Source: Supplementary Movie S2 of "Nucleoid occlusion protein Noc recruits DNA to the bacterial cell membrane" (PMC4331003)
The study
The authors study Noc, a DNA-binding nucleoid occlusion protein of the rod-shaped bacterium Bacillus subtilis that helps prevent cell division over the nucleoid (the bacterial chromosome). They ask what Noc needs in order to work, using fluorescent fusions, mutants and drug treatments.

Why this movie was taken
It is the drug-treated member of a set of time-lapses of Noc at the cell surface; another movie shows the same strain untreated. Cells of strain DWA206 make Noc fused to monomeric YFP (Noc-mYFP, shown in grey), induced with 0.5% xylose in CH medium. They were treated for 5 min with 100 µM CCCP, an ionophore that collapses the membrane electrical potential and the proton gradient. Lower panel: TIRF microscopy, which lights only a thin layer next to the coverslip. Upper panel: the corresponding 'zero-angle' image. There is no DNA or membrane marker. One image every 500 ms for about 30 s; clock printed in seconds. Scale bar 5 µm.

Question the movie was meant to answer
How is Noc-mYFP distributed at the cell surface after CCCP treatment, and how does it behave over time?

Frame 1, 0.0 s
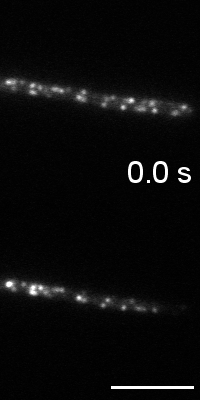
Noc is a ParB-like protein that links the *B. subtilis* chromosome to control of division. From other work, it binds dozens of specific sites spread over most of the chromosome but sparse near the terminus, and helps keep FtsZ and the division machinery from assembling over unsegregated DNA. To act at the division site, Noc complexes plausibly need to reach the membrane. Some proteins held there by amphipathic helices, such as MinD, are known to detach when the membrane potential collapses. CCCP therefore tests whether Noc's surface pattern or motion depends on an energised membrane.

After 5 min in CCCP, Noc-mYFP is still clustered rather than evenly dispersed. The zero-angle view shows many discrete foci along the rod, often near its two edges, over a weak diffuse signal. Many of the same foci light up in TIRF, so Noc clusters lie at or very near the cell surface facing the coverslip. Foci near the visible cell end almost vanish in TIRF, probably because that end lifts away from the glass. Without a DNA marker, I cannot say how the clusters relate to the nucleoid, and proximity alone does not prove membrane binding. One frame cannot show mobility; whether the foci stay put or wander is the next question.

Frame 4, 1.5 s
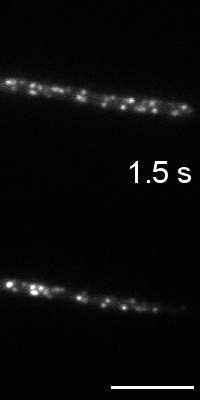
The Noc clusters hold their places at the cell surface over these 1.5 s. In TIRF, nearly every focus can be matched to itself, displaced by less than 0.1 µm. Brightness mostly varies within frame-to-frame flicker, with one exception: the first cluster beyond the close pair toward the dim cell end is about 40% brighter from 0.5 s on, probably because that complex sits nearer the membrane or holds more Noc-mYFP. The zero-angle panel is a single still image, so mobility can be judged from TIRF alone.

A protein diffusing freely in the cytoplasm would typically cross a micrometre or more in this time, so the foci are probably large or tethered assemblies. Noc bound to its chromosomal sites could explain that, since bacterial DNA loci generally move slowly, and membrane attachment could restrain them further. CCCP may also damp motion indirectly, by draining cellular energy and slowing the cytoplasm and chromosome. This interval cannot separate these causes, and whether CCCP changed mobility at all needs the untreated movie. Stable foci also do not exclude exchange of individual Noc molecules within them.

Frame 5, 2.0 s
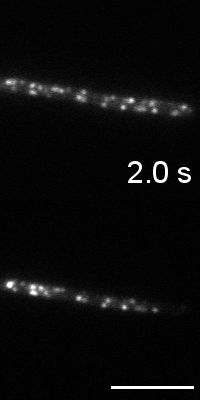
The Noc clusters did not visibly rearrange over this half second. Each TIRF focus is still in its place along the rod, with none appearing, vanishing, merging or splitting, and the slight brightness differences are within flicker.

The steady brightness adds a point about depth. TIRF illumination typically fades over roughly 100-200 nm from the glass, so a cluster drifting inward toward the cell centre should dim markedly even if it kept its position along the cell. None clearly does, so the clusters are holding their distance from the surface as well as their place along it. That fits Noc-DNA complexes held close to the membrane, but a slow-moving chromosome lying just beneath the membrane would look the same over so short a time. Longer observation is needed to tell whether clusters ever leave the surface layer under CCCP.

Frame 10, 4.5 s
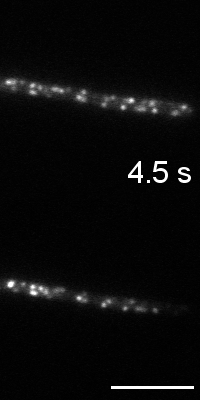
The Noc clusters are still confined to their places at the cell surface, so the stability seen earlier now extends to 4.5 s. Nearly every TIRF focus can be followed through the interval, with shifts below 0.1 µm that look like local jitter, not travel along the rod. Their spread has not clearly grown with the longer wait, as it would for freely diffusing particles. Tethering to slow, elastically constrained chromosomal DNA could produce this, with or without membrane attachment.

The cluster just beyond the close pair toward the dim end, which had brightened at 0.5 s, falls back by roughly 40% between 2.5 and 4.0 s. Over the same period the near member of the close pair gains slightly and its partner holds steady. Opposite changes in neighbours, with little loss from the rod as a whole, argue against bleaching; the fading cluster may have moved slightly deeper or lost some Noc-mYFP. It remains visible, so no clear departure from the surface layer has occurred, but it qualifies my earlier view that cluster depth is fixed.

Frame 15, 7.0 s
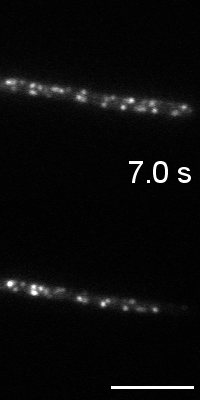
The Noc clusters stay confined to their places at the cell surface through 7.0 s, but two of them gain signal strongly. Most TIRF foci still sit within about 0.1 µm of where they were 2.5 s earlier. About midway along the stretch between the central pair and the dim cell end, the brighter member of a close pair gains roughly 40%, most clearly at 6.0 s, and keeps it, while its partner changes little. The last fairly bright focus before the dim end then brightens by about half in one step between 6.5 and 7.0 s. The upper member of the central pair weakens slightly.

Bleaching cannot explain the gains, and tilting of the whole cell should have affected neighbours together. The Noc-DNA complexes are probably making small local movements toward or away from the membrane, since TIRF turns tens of nanometres of depth into brightness. Gain or loss of Noc molecules, or compaction of a cluster, would look similar. Either way, sideways confinement persists after CCCP, which fits tethering without identifying the tether.

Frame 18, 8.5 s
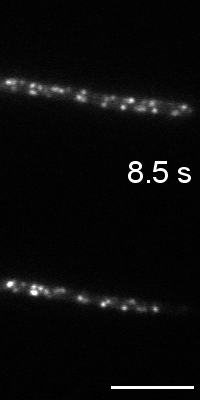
The Noc clusters stay confined at the cell surface through 8.5 s, and the brighter states reached earlier persist. Each main TIRF focus keeps its place among its neighbours. The last fairly bright cluster before the dim cell end, which brightened at 7.0 s, stays at nearly twice its starting signal, and the close-pair member that gained signal at about 6.0 s is still bright 2.5 s later. The cluster just beyond the close pair toward the dim end regains signal too, shifting by a little under 0.1 µm as it does so. No cluster leaves the surface layer, and no bright new one enters it.

These complexes therefore probably settled into slightly different states, either nearer the membrane or holding more Noc-mYFP, instead of blinking briefly. Slow relaxation of the DNA around a Noc complex could hold it there, though I cannot test that here. Persistence of both position and brightness suits a tethered assembly, but does not show whether chromosome, membrane or both provide the tether after CCCP.

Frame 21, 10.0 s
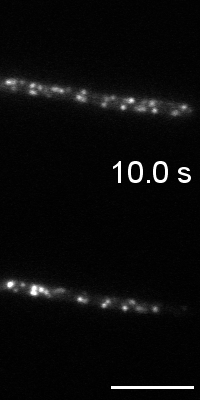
The Noc clusters remain confined at the cell surface to 10.0 s, but one crowded group changes internally. In the tight group well away from the dim cell end, the cluster beside the brightest one gains TIRF signal from about 9.0 s. By 10.0 s the two look closer together and a third neighbour is brighter, although the shifts are only about 0.1 µm and the spots nearly overlap at optical resolution. I would not call this fusion. Noc complexes on neighbouring stretches of DNA could be jostling together or moving nearer the membrane; Noc-mYFP redistribution is another possibility.

Meanwhile, the close-pair member that brightened at about 6.0 s looks weaker at 10.0 s, so its brighter state may not be lasting, though one frame cannot settle that. Overall, after CCCP the clusters still make small local movements without travelling along the rod, as expected for tethered but flexible assemblies.

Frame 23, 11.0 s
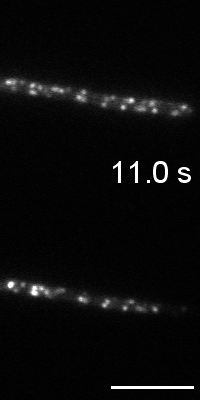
The Noc clusters stay confined at the cell surface to 11.0 s. Each main TIRF focus keeps its place among its neighbours, and no cluster clearly leaves or enters the surface layer. In the tight group away from the dim cell end, the third neighbour comes closest at 10.5 s, then is weaker and farther off again by 11.0 s. The two brightest members, however, stay about 0.32 µm apart, slightly closer than before, and blend into one elongated spot. Part of the tightening was therefore a passing fluctuation and part has lasted so far. Flexible DNA could let Noc complexes jostle around average positions in this way; blending at this spacing is no evidence of fusion.

The next cluster along from the close pair toward the dim end also loses about a quarter of its signal. It could have dipped slightly deeper or lost a little Noc-mYFP; bleaching is a poor explanation, because the rod as a whole has not dimmed. With CCCP present, surface confinement has now lasted 11 s, though its tether is still unidentified.

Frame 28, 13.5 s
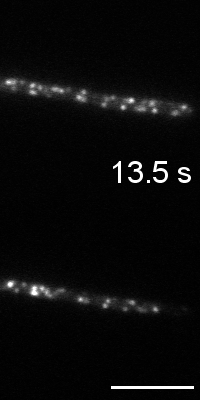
The Noc clusters remain confined at the cell surface through 13.5 s, and two neighbours now change in opposite directions. The cluster next along from the close pair toward the dim cell end, already fainter at 11.0 s, is at little more than half that signal by about 12.0 s and stays weak on average. The cluster diagonally beside it, near the opposite edge of the cell, becomes the brighter of the two, with little movement along the rod by either.

The sustained fading makes flicker a poor explanation, and bleaching would not brighten the neighbour. The complexes probably shift independently in depth, one sinking slightly and the other approaching the membrane, perhaps as the underlying DNA flexes; a slight roll of the cell or a change in bound Noc-mYFP could also contribute.

The close-pair member that brightened around 6 s has meanwhile returned nearly to its starting level, so its brighter state lasted several seconds and then reversed. The bright cluster farthest from the dim end also loses signal, more than the slight dip of the rod as a whole. Thus, after CCCP, depth or Noc content fluctuates more visibly than lateral position.

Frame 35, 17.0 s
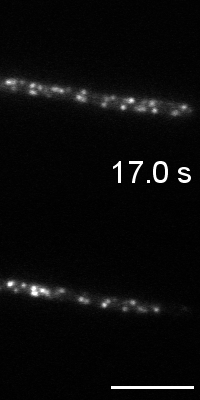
The Noc clusters remain confined at the cell surface to 17.0 s, while one member of the crowded group away from the dim cell end shifts sideways. Between 16.0 and 17.0 s, the neighbour on the side toward the dim end brightens in TIRF and moves about 0.1 µm across the rod toward the cell's midline. It comes slightly nearer the brightest cluster and its fainter outer neighbour, but slightly farther from the other bright one, and stays resolvable from both bright clusters. This is therefore a displacement of one complex, not the general tightening seen near 10 s. A Noc complex on flexible DNA could probably swing this far; approach to the membrane or a gain of Noc-mYFP could add to the brightening. The close-pair member that had faded by 13.5 s has also brightened again.

Elsewhere, clusters keep their order and spacing. Free diffusion at even 0.01 µm²/s, slow for a protein assembly, would give shifts of roughly 0.8 µm over 17 s, so these clusters are restrained. Their persistence in CCCP shows that surface-proximal clustering lasts without a normal membrane potential, provided the drug worked here, but does not identify the tether.

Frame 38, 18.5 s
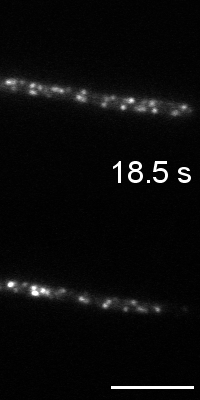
The Noc clusters keep their arrangement at the cell surface through 18.5 s. All foci shift together by only about 0.03 µm toward the dim cell end, with little change in spacing. This continues a slow shared creep that has added up to about 0.1 µm since the recording began, better explained by slip of the cell or stage than by Noc moving inside the cell, so I do not count it as cluster mobility.

Within the crowded group away from the dim end, the member that moved toward the midline by 17.0 s holds its new position and its extra brightness. A Noc complex that settles in a displaced position for seconds, instead of springing straight back, suggests that its tether allows slow excursions, as flexible DNA might. The lower bright cluster is brightest at 18.5 s, but in a single frame, which flicker could explain. The brighter member of the close pair weakens a little. The group's bright neighbours have not merged with the displaced member, so fusion after CCCP still has no support.

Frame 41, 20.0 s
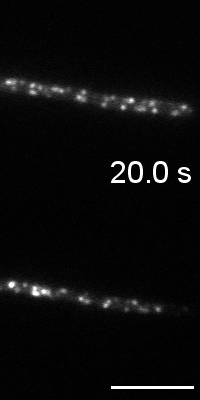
The Noc clusters keep their order and surface confinement through 20.0 s, and the displaced member of the crowded group drifts farther. It lies another 0.05 µm or so toward the midline, about 0.15 µm in all from its place at 13.5 s, and closer to the fainter cluster on its outer side. This is the largest individual displacement so far, yet still far less than free diffusion would give, as expected for a complex on a flexible tether. Most foci also shift together by about 0.03 µm toward the dim cell end, again best explained by slip of the cell or stage.

The central pair, nearly blended at 18.5 s, is more clearly separate at 20.0 s, about 0.4 µm apart. The distance between its members has grown by only about 0.03 µm; much of the change comes from the lower, fainter member brightening by about a third, through approach to the membrane or a gain of Noc-mYFP.

Twenty seconds of recording in CCCP thus still show local fluctuation without wholesale loss of clusters from the surface.

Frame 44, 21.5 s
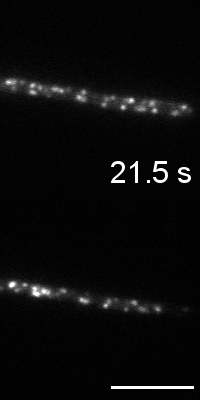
The Noc clusters stay confined at the cell surface through 21.5 s, and the central pair draws back together. Its two members, distinct at 20.0 s, have blended into one short, elongated spot by 21.5 s, about 0.3 µm apart. Neither has dimmed: the upper member keeps its signal and the lower one stays brighter than before 20 s. The clear separation therefore lasted about a second. Two Noc complexes on flexible DNA, each fluctuating around a restrained average position, would behave this way, whereas freely diffusing clusters would be unlikely to keep returning. With spots this close to the optical limit, a small change in depth or Noc-mYFP content could contribute to the blending.

In the crowded group, the displaced member stays near the midline. The other clusters keep their order and spacing. The faint focus near the dim cell end is weakest at 20.5-21.0 s but is clearer again at 21.5 s, so I treat that as flicker near the detection limit and not as detachment from the surface under CCCP.

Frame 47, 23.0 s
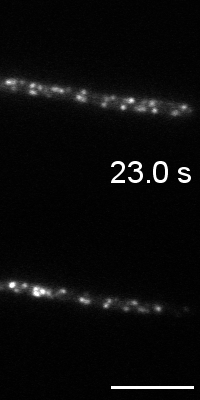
The Noc clusters stay confined at the cell surface to 23.0 s, and the crowded group away from the dim cell end draws together. Its bright members are still resolvable at 22.0 s. From 22.5 s the member that had lain displaced toward the midline moves along the rod toward its two bright neighbours, ending about 0.4 µm from each, and gains signal. By 23.0 s the dips between the spots are shallow and the group looks more continuous, with individual shifts of only about 0.1 µm or less. This resembles the approach near 10-10.5 s, when the same member came close and then backed away. Recurrence suits Noc complexes jostling on flexible, tethered DNA better than progressive fusion, although movement closer to the membrane or a gain of Noc-mYFP could also make the spots blend.

The central pair remains blended, and the other clusters keep their order and spacing along the rod. After CCCP, Noc therefore still fluctuates locally without travelling, and the repeated crowding does not reveal whether DNA or membrane provides the restraint.

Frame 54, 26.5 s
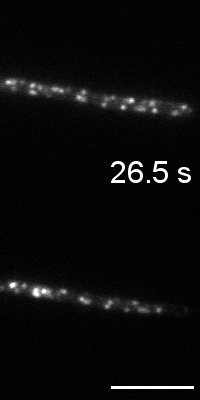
The Noc clusters stay confined at the cell surface to 26.5 s, and the crowded group loosens on one side while closing on the other. The member that had approached at 23.0 s is back to about 0.5 µm from the brightest cluster by 24.0 s, with a clear dip between them. Over the following seconds the two brightest members draw closer, from about 0.32 to 0.26 µm, and no longer resolve. By 26.5 s the group therefore forms two main bright spots roughly 0.5 µm apart: a blended pair and the member that backed away. The return strengthens the view that Noc complexes jostle reversibly around restrained positions and weakens progressive fusion of the group, although I cannot tell whether the blended pair is touching or merely too close to separate.

Elsewhere the changes are small. The last fairly bright cluster before the dim cell end varies within its flicker and keeps the higher signal it reached at about 7 s. A shared shift of about 0.03 µm again points to slip of the cell or stage. No cluster travels along the rod, so in CCCP the surface pattern persists while its members fluctuate locally.

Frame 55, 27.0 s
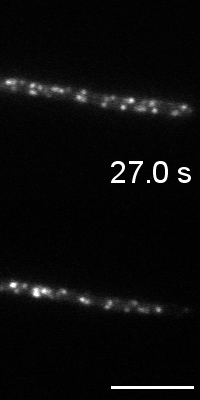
The Noc clusters did not visibly rearrange over this half second. Each TIRF focus keeps its place among its neighbours. In the crowded group away from the dim cell end, the blended bright pair and the member that backed away can still be told apart, so the arrangement of 26.5 s has not obviously reversed.

The last fairly bright cluster before the dim end looks slightly brighter and the upper member of the central pair gains a little signal, both within the range each has shown before. The faint focus nearest the cell end is still just detectable, as expected for a cluster near the limit of the TIRF layer.

Noc thus stays clustered near the surface 27 s into this recording in CCCP, restrained by a tether this movie cannot identify.

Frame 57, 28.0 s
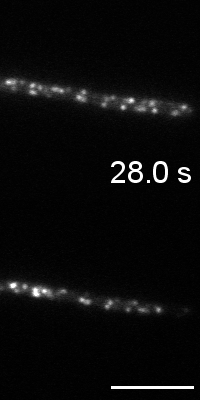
The Noc clusters keep their arrangement at the cell surface through 28.0 s, with only a small internal change in the central pair. The upper member, clearly the brighter at 27.0 s, loses some TIRF signal until the two are nearly equal and the pair looks slightly more drawn out, without clearly separating as at 20.0 s. One Noc complex may have dipped slightly while its partner held its depth, or Noc-mYFP content may have changed, but the shift is close to flicker.

The crowded group away from the dim cell end is still resolvable, although the small cluster flanking it on the side toward that end is fainter. No cluster travels along the rod or clearly leaves the surface layer. The interval adds no new behaviour: after CCCP, Noc complexes still fluctuate locally around restrained positions. Whether an energised membrane would make them more mobile must come from the untreated movie.

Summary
Noc binds many chromosomal sites and, from other work, helps keep division off unsegregated DNA. Five minutes after CCCP, Noc-mYFP in this rod is still clustered: zero-angle foci lie along the rod, often near its edges, and many also light up in TIRF, placing them at or close to the surface. Over 28 s, clusters keep their order and approximate spacing. Individual movements are mostly below 0.1 µm. A slow shared creep, present from early on, adds up to about 0.23 µm and is probably cell or stage movement. The rod's total TIRF signal is the same at the end as at the start, so bleaching explains little.

Brightness varies more. One close-pair member rises near 6 s, falls back by 13.5 s and rises again; the last fairly bright cluster before the dim end gains at 7 s and keeps the gain; two neighbours change oppositely by 12-13.5 s, and the one that dims stays weak. In the crowded group, one member approaches its bright neighbours near 10.5 and 23 s and backs away each time, and sits displaced across the rod by up to about 0.15 µm in between. The central pair separates at 20.0 s and blends by 21.5 s. Tethered complexes fluctuating on flexible DNA probably explain this, with altered depth or Noc content also possible.

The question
After CCCP, Noc-mYFP remains in discrete foci near the cell surface, unevenly spaced along the rod. These foci persist and are laterally restrained, with small local movements and brightness fluctuations but no clear travel along the cell. The movie answers this clearly for one visible cell or chain: matching TIRF foci at 0.0, 7.0, 13.5, 21.5 and 28.0 s shows it. The zero-angle panel is a single still, so it supports distribution only.

In the paper's untreated movie of the same strain, foci also sit at the surface but move about twice as far: typically 0.05 µm in 0.5 s and 0.10 µm in 8 s, against about 0.02 and 0.05 µm here. CCCP therefore appears to quieten the foci without releasing them, though this compares one field each. In another movie, without CCCP, Noc lacking its first ten residues hardly lights the surface; later work assigns those residues to a membrane-targeting helix [PMC8429893]. The foci here are thus probably still membrane-attached, but this movie has no membrane marker and no proof that the potential collapsed.

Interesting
First, one member of the crowded group repeatedly approaches its neighbours and backs away. Noc complexes on nearby DNA may touch transiently without fusing. I am moderately sure of the pattern but unsure of the cause, because the spots approach the optical limit. Super-resolution tracking of Noc with labelled binding sites could test it.

Second, neighbouring clusters change brightness in opposite directions, and some changes last: by the end one cluster has lost about 60% of its early signal and another has gained about 80%. They may move independently in depth or exchange Noc. I am fairly sure bleaching cannot explain this, but cell roll remains possible. Three-dimensional tracking alongside a membrane marker would test depth, and FRAP of single foci would test exchange.

Third, stretches of the rod with few foci, on either side of the central pair, appear in both panels and persist in TIRF to 28.0 s. They could be gaps between nucleoids, Noc-poor terminus regions or future division sites. I am confident they persist but not of their identity. DNA, terminus and FtsZ labels would distinguish these.

